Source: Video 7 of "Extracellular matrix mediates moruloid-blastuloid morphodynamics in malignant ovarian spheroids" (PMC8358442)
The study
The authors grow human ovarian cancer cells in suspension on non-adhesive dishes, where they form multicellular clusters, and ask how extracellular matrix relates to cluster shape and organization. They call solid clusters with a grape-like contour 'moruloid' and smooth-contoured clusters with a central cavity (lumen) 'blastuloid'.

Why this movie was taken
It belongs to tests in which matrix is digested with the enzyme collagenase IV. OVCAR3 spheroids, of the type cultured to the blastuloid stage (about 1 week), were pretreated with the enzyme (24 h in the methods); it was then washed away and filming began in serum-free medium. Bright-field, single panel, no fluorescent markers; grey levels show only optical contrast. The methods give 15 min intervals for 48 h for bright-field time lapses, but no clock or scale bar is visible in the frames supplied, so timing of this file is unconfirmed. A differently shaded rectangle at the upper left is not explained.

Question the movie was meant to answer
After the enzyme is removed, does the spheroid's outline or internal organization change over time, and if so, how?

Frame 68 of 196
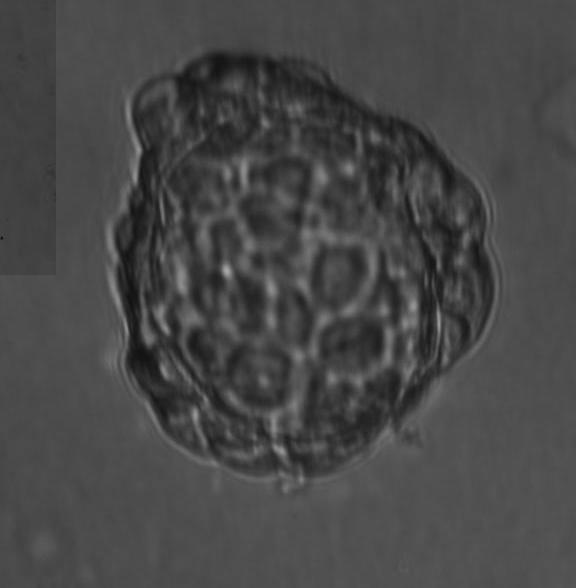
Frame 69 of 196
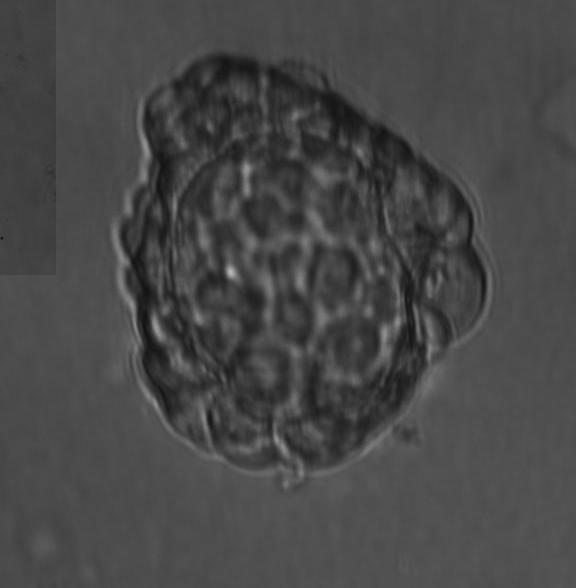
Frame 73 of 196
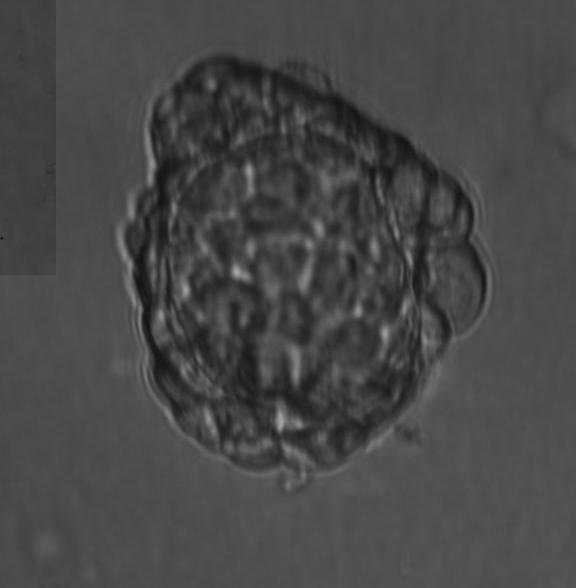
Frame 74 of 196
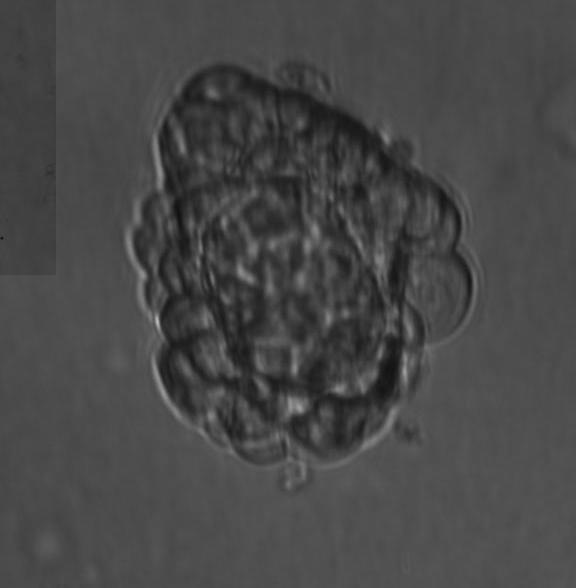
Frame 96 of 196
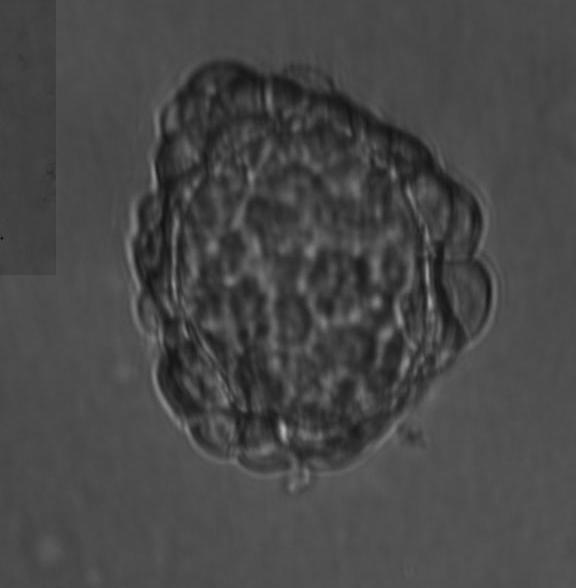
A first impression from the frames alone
One cleft at the bottom pole opens at successive collapses and may be a recurrent weak point or leak valve. Seen: a vertical cleft or border lies above the attached fragment in early frames (about 12-46). A dark cleft and bright seam develop there at 70-73, just before the drop at 74, and a bright gap persists there at 74-96. A deep cleft reopens in the same sector at 168 and dark gaps lie there at 172-173. Inference: if the same contact fails repeatedly, collapse is set by one local defect rather than by mean wall tension, which would explain why collapses start from different lumen sizes. The fragment could mark a tether that concentrates stress. No breach is resolved, and thick wall cells rounding up would also make clefts.

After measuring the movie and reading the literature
A recurring bottom cleft, but no proven leak
A border between cells at the bottom of one hollow cancer-cell ball looks like a cleft around its collapses, but it did not consistently move or change first, so the movie does not show that fluid escapes there.

The tests that would prove a leak, luminal dye and a junction reporter, cannot be run on this bright-field movie. The test that can be run, whether the bottom moves first, came out against a consistent weak point: a small lead in 2 of 4 onsets, none clear in 1, the reverse in 1. Everything below concerns one spheroid and five main shrinkage steps.

The structure is real. A vertical border above the outside fragment is visible from the compact start through inflation to the last collapse. A bright patch with a dark edge appears at its inner end at 71-73, after the first drop and before the second. That is a fresh visible change before 1 of 5 steps. A bright gap then persists for about 30 frames.

The two small leads, 0.89 and 0.34 px, are matched at this sector in only 1 of 61 quiet frame pairs, but some sector leads as much in 11 and 7 of 61. In the main recoil frames the bottom moves less than average. Border contrast does not single out the bottom before any of four onsets.

Refilling at 89-102, with the gap present, is 828 px per frame, like other periods (811, 839), so a continuously open hole is unlikely then. Early refilling at 76-88 is slower, 389, which a leak or an ordinary pause could explain.

I favour an ordinary border made conspicuous by thickening, rounding wall cells and changing optical depth. By eye, furrows between rounded cells appear around the rim, also in enzyme-free Video 4 spheroids. But my contrast measure did not rise across drops (median 0.93-1.00), so this mechanism is inferred, not shown. In one V4 spheroid, 3 of 3 collapses mostly finish within one interval with no earlier cleft visible to me; sampling is too slow to order events.

The fragment is not pulled by the wall. It drifts with the background and is left behind at 172. Weak adhesion of the bottom to the agar could explain the low recoil, untested.

The source paper shows collapse and recovery in untreated spheroids (Fig. 2H) and lumen return after washing (Fig. 4H), without a repeated cleft. The nearest paper, PMC12590526, reports collapse with loss of luminal dye and prominent cell interfaces. Fixed rupture sites are known in Hydra. What remains new is only an unproven fixed exit, which I put at 6%.

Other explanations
1. Recurrent leak site here (about 8%). For: lead in 2 of 4 onsets, patch before 1 of 5 steps, slow early refill at 76-88. Against: no lead in 2 of 4 (one reversed), contrast not singled out before any of 4 onsets, equal leads common elsewhere, normal refill at 89-102 with the gap still present. Brief opening and resealing between frames cannot be excluded.
2. Fragment as tether concentrating stress (about 7%). For: bottom recoils least. Against: fragment is not pulled and is passively left behind at 172. Weak adhesion to the agar bed could explain the low recoil; untested.
3. Mostly optical: focus and refraction change with inflation (about 10%). For: contrast varies without consistent direction. Against: area changes and the 71-73 patch are real.
4. Dividing, dying or extruding cell behind the patch (about 10%): cannot be resolved.

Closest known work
Nearest: PMC12590526 (opened, passages), OVCAR3 blastuloids: periodic collapse and recovery, loss of luminal fluorescein on collapse, columnar cells with prominent interfaces when collapsed. Same: cells, collapse, cell-shape account. Differs: no enzyme wash in those passages, and no fixed exit site. Left as new: only the unproven fixed site.
PMC11925399 (opened, passages), Hydra: recurrent rupture holes at actin foci. Same idea; different animal, holes imaged.
PMC8664257 (not opened): Hydra inflation-deflation.
PMC11949850 (not opened): blastuloid elasticity.

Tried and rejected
First dense flow gave 23.7 px at the bottom for 68-69; rejected, since background vectors were large and block matching and edge position gave 7 px. One repeat returned no output. The local flow method sees the obvious recoils. Block matching at 73-74 is unreliable in several sectors. Contrast as a measure of rounding failed to follow collapse: it may be insensitive, so its null is weak evidence both for and against. The fragment was masked or interpolated in the motion and contrast tests. Block-difference spikes served only to choose frames. Outline area is a proxy for lumen volume. Untestable here: dye exit, ZO-1 or membrane reporter, sub-frame timing.

